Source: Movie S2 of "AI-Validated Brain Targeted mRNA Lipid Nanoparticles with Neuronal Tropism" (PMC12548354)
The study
The authors attach small molecules, including an acetylcholine derivative, to the PEG-lipids of LNPs and test delivery in cultured cells, mice and human brain organoids. Part of the work asks how the particles interact with acetylcholine receptors.

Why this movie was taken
Live HEK293 cells express AchLightG, a sensor built from an M3 muscarinic acetylcholine receptor scaffold carrying a circularly permuted GFP (green; designed to brighten when an agonist binds). Untargeted LNPs, which carry no acetylcholine ligand, are applied as the control for acetylcholine-LNPs. Single panel, one green channel, two-photon microscopy at room temperature. A clock is printed in the frames (0 min in the first, 34 min in the last), and "+ Treatment" is printed after the particles are added. Scale bar 50 µm.

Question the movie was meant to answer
Does the green sensor fluorescence of the cells change after the untargeted particles are applied, and if so, when and where?

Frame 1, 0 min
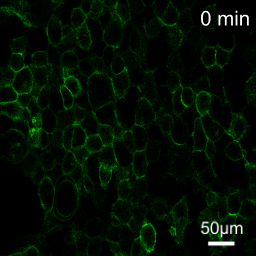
These HEK293 cells carry AchLightG, an acetylcholine sensor in their plasma membrane. Its M3 receptor scaffold has the binding pocket facing the medium. In sensors of this design, agonist binding shifts the transmembrane helices, which changes the environment of the circularly permuted GFP's chromophore and brightens it within seconds. The signal therefore combines how much sensor a cell holds with how much of it is activated.

Untargeted LNPs lack the acetylcholine ligand, so they should not engage this pocket. The experiment asks whether the lipid particle itself, or its addition, alters the signal. A change could also come from altered pH, membrane disturbance or sensor internalisation.

At 0 min the cells form a crowded layer and are untreated. Most show a thin sensor outline around a dark interior, so much of the visible sensor has reached the surface, where a ligand could meet it. The outlines are dim but present, as expected for a sensor with some ligand-free fluorescence. Neighbouring cells differ in brightness, probably through unequal expression. A few cells also hold bright internal spots, probably sensor in secretory or endosomal compartments and less accessible to outside ligand. This is the baseline for each cell; one frame cannot show how stable it is.

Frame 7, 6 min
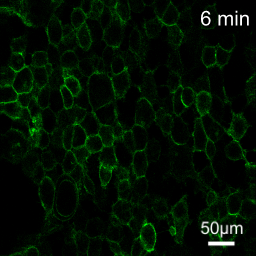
The cells are still untreated, as no treatment label has appeared, and the sensor stays at its resting level through these 6 minutes. It is not perfectly steady: all outlines together are about a tenth dimmer than average at 0 min, about a tenth brighter at 2 min, and near the average at 4 and 6 min. Every cell changes by almost the same fraction, which fits a fluctuation in illumination or detection better than receptors being activated in unison. This shared flicker of about 10% is the noise against which a response must be judged; one cell departing from its neighbours would be much easier to detect. There is no progressive bleaching.

The steady outlines beneath this flicker suggest that the receptor scaffold is not shifting between inactive and active states on a large scale, and that sensor delivery to the membrane roughly balances its removal. The lasting differences between neighbours fit unequal sensor expression better than passing bursts of activation. The bright internal spots persist in the same cells, so there is no visible wave of internalisation. Cell borders barely move, so a later change could be compared cell by cell with this baseline.

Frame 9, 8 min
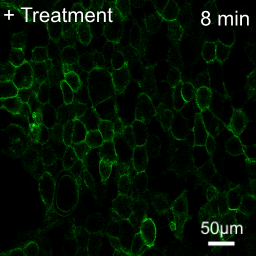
The sensor stays at its resting level as the untargeted particles go on: the treatment label now appears, yet the outlines carry within about 2% of their 6 min signal and no group of cells stands out as responding. The whole layer has shifted together by about 9 µm, probably from the addition itself. Once that sideways step is allowed for, the same membranes fit their earlier outlines closely, so the cells were displaced in the field without visible detachment, rounding or a large change of focus.

A freely dissolved agonist reaching the M3 pocket would be expected to act within seconds and to keep the sensor bright while it stayed bound. The unchanged outlines therefore argue against a rapid, sustained agonist-like effect, or a large disturbance from adding fluid. A flash that rose and fell between images taken 2 min apart would be missed. The bright internal spots remain in the same cells, with no visible loss of sensor from the membrane. However, particles about 100 nm across diffuse slowly, and they may not yet have reached every cell, so a delayed effect remains possible.

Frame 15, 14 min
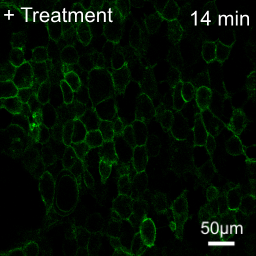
The sensor still shows no agonist-like response about 6 min after the untargeted particles went on. The same cells keep their dim or bright outlines, and no brightening starts in one region and spreads. All cells are slightly brighter at 10 min, within the range already seen before treatment, and about 15% dimmer by 14 min. Surface and internal sensor fade together, by a similar fraction in most cells, while the outlines stay as sharp as before. A shared change in illumination or detection explains that most simply, with mild bleaching possible; receptors switching off would be expected to spare sensor held inside the cells.

The added minutes weaken, but do not exclude, the idea raised at 8 min that slow particle arrival was delaying a response, because these unlabelled particles give no sign of how many have reached the cells. Cell outlines remain continuous and no new internal spots appear, so there is no sign of large-scale sensor internalisation or gross membrane damage. Particles could still be binding or entering cells by routes this sensor does not report.

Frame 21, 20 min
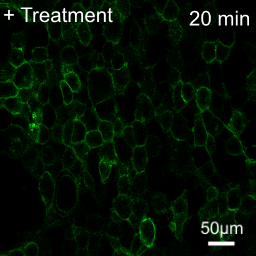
The sensor remains near its resting level about 12 min after the untargeted particles went on, and no cell or patch brightens beyond flicker. The fading seen at 14 min disappears completely at 16 min, then a similar dimming of about 12–15% returns at 18 and 20 min. A loss that reverses within 2 min cannot be bleaching, and because most cells move up and down together it is better explained by illumination or detection than by receptors leaving and re-entering an active state.

Small differences between cells slowly accumulate, with some keeping slightly more signal and others losing a little, as expected if cells move slightly and different membranes enter the optical slice. The bright internal compartments stay in the same cells and only rearrange slightly, probably by ordinary vesicle movement. Membrane outlines stay continuous, so sensor delivery and removal still seem balanced. A gradual response is becoming less likely, but with no agonist added here, this movie alone cannot show that these cells' sensors are able to respond.

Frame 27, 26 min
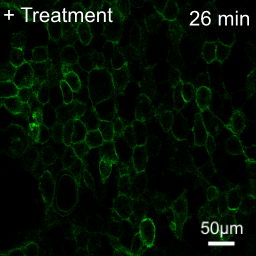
The sensor is still at rest about 18 min after the untargeted particles went on. From 20 to 26 min the same cells keep bright or dim membranes, with no rise in any cell or patch. The shared level is steady but sits about 14% below the pre-treatment average, a little beneath the dimmest untreated image. Cells on the sparser side, farthest from the open gap, have lost somewhat more, up to about a quarter in a few. Agonist binding would be expected to raise the signal, so this drift is opposite to a response; low illumination and cells moving in the slice are the likeliest causes.

The nearly steady signal also says something about cell health. In sensors of this family the circularly permuted GFP sits in the third intracellular loop (PMC6747460), so it faces the cytosol and can be sensitive to its pH. The absence of a large change therefore argues against a large cytosolic pH shift, as well as against receptor activation; a slight acidification could be hidden in the mild dimming.

The two cells with bright internal spots keep them. Particles may be entering cells by now, but this sensor cannot show that.

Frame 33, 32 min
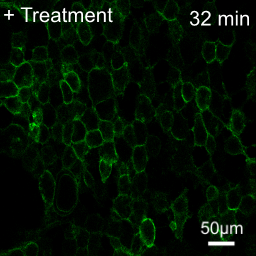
The sensor still rests near its baseline about 24 min after the untargeted particles went on. All membranes dim to about 80% of the pre-treatment level at 28 min, then regain about 94% by 32 min. Bright and dim cells dip and recover together while their outlines stay equally sharp, so a passing change in illumination or detection explains this better than receptors switching off and on. The recovery also shows that most of the dimming present since 18 min was not a permanent loss of sensor by bleaching or degradation.

In the crowded region the outlines and the fainter haze between them rise and fall in proportion, so surface sensor is not visibly being gathered into, or lost from, the cell borders.

Membranes also stay continuous, with no visible blebbing or rupture. Ionizable lipids in LNPs are typically close to neutral at the pH of medium and become charged mainly in acidic endosomes, so the particles would probably disturb the surface membrane little. The bright internal spots persist in the same cells, giving no sign of delayed sensor internalisation.

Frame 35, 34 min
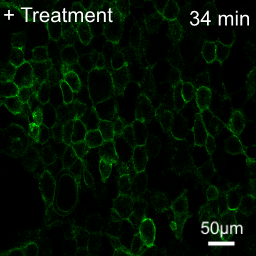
The sensor ends the movie close to its resting level, about 26 min after the untargeted particles went on. From 32 to 34 min the same cells keep their bright or dim membranes, and the shared signal changes by only about 2%, ending about 8% below the pre-treatment average and level with the first image.

Over the whole movie, no cell or patch shows a sustained rise beyond flicker, so particles without the acetylcholine ligand give no visible agonist-like activation. A weak response hidden within the flicker, or binding that leaves the receptor's shape unchanged, remains possible.

The lack of visible internalisation should be read cautiously: inserting the fluorescent protein in the third intracellular loop hinders coupling to G proteins and arrestin in sensors of this type (PMC6747460), so they may stay at the surface even when activated.

In the study's acetylcholine-LNP movie, every sensor-bearing cell measured brightens well beyond this range, ending at about 2.6 times baseline. That supports a sensor able to respond in this assay, although those are different cells and free agonist was not tested on the ones here.

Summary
These HEK293 cells display AchLightG, an M3-receptor-based sensor, in their plasma membrane. An agonist in its pocket should change the receptor's shape and brighten the attached circularly permuted GFP within seconds.

From 0 to 6 min the untreated cells held a resting signal with a shared flicker of about 10% either way. Bright and dim neighbours kept their ranking, probably reflecting unequal sensor expression. Untargeted LNPs were on by 8 min, when the whole layer shifted by about 9 µm, probably from the addition. The membranes matched their earlier outlines once this shift was allowed for, and no wave of brightening followed. All cells dipped at 14 min, recovered at 16 min, stayed about 14% low from 18 to 26 min, reached about 80% of baseline at 28 min and recovered to 92–94% by 32–34 min. Most cells moved together and outlines stayed equally sharp, which fits illumination or detection fluctuations better than receptor inactivation or bleaching.

At 34 min, about 26 min after addition, the membranes carried roughly the signal of the first image. They remained continuous, without obvious rupture or large-scale sensor internalisation. The particles themselves are unlabelled, so their binding and uptake are not visible.

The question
No response is visible. Across 111 cells measured after alignment, the shared signal is 99% of baseline at 8 min and never rises above the pre-treatment maximum. No single cell exceeds about 1.16 times its own baseline at any time. The only departure is a mild dimming, opposite to activation, strongest in a few cells on the sparser side of the layer, which lose about a quarter by 22–28 min; cells shifting in the optical slice probably add to the shared fluctuation there.

The same measurement applied to the acetylcholine-LNP movie finds every measured cell rising. Those cells reach about 1.4 times baseline by 12 min, then nearly double in one 2 min step at 24 min. The contrast supports a ligand-dependent response, with three cautions: those cells already drift upward before treatment; their main step comes 16 min after the treatment label; and in one cell a bright internal spot brightens about 1.7-fold with the surface, so a change in imaging gain cannot be excluded.

For the untargeted particles, a change smaller than the flicker, a flash between images, or binding without a change in receptor shape would be missed. Acetylcholine added to these same cells at the end would close the gap.

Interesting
1. One large cell at the edge of the layer contains a second complete sensor ring from 0 to 34 min, about 40 by 70 µm. It could be a cell inside a cell, a giant vacuole, or overlapping cells. The structure is clear, its identity uncertain. A z-stack with nuclear and cytosolic dyes would distinguish these.

2. A faint fluorescent speck appears in the cell-free gap at 16 min and travels at roughly 5 µm/min to the edge of the layer, where it is last seen beside a marginal cell at 26 min. It could be a sensor-bearing cell fragment or autofluorescent debris carried by flow (low confidence); nothing identifies it as a particle aggregate. Labelled LNPs and a membrane dye would tell. By contrast, the bright internal spots of two neighbouring cells stay equally concentrated throughout, as expected of secretory or endosomal stores present before treatment.

3. By the scale bar, most cells are roughly 30–50 µm across and one central cell is about 70 µm long, larger than typical HEK293 cells. They could be flattened, fused or polyploid, or the scale bar could be wrong (low confidence). The acetylcholine-LNP movie has the same bar and similar cell sizes, so this is not a peculiarity of this field. Checking the calibration, then counting nuclei and measuring DNA content, would decide.

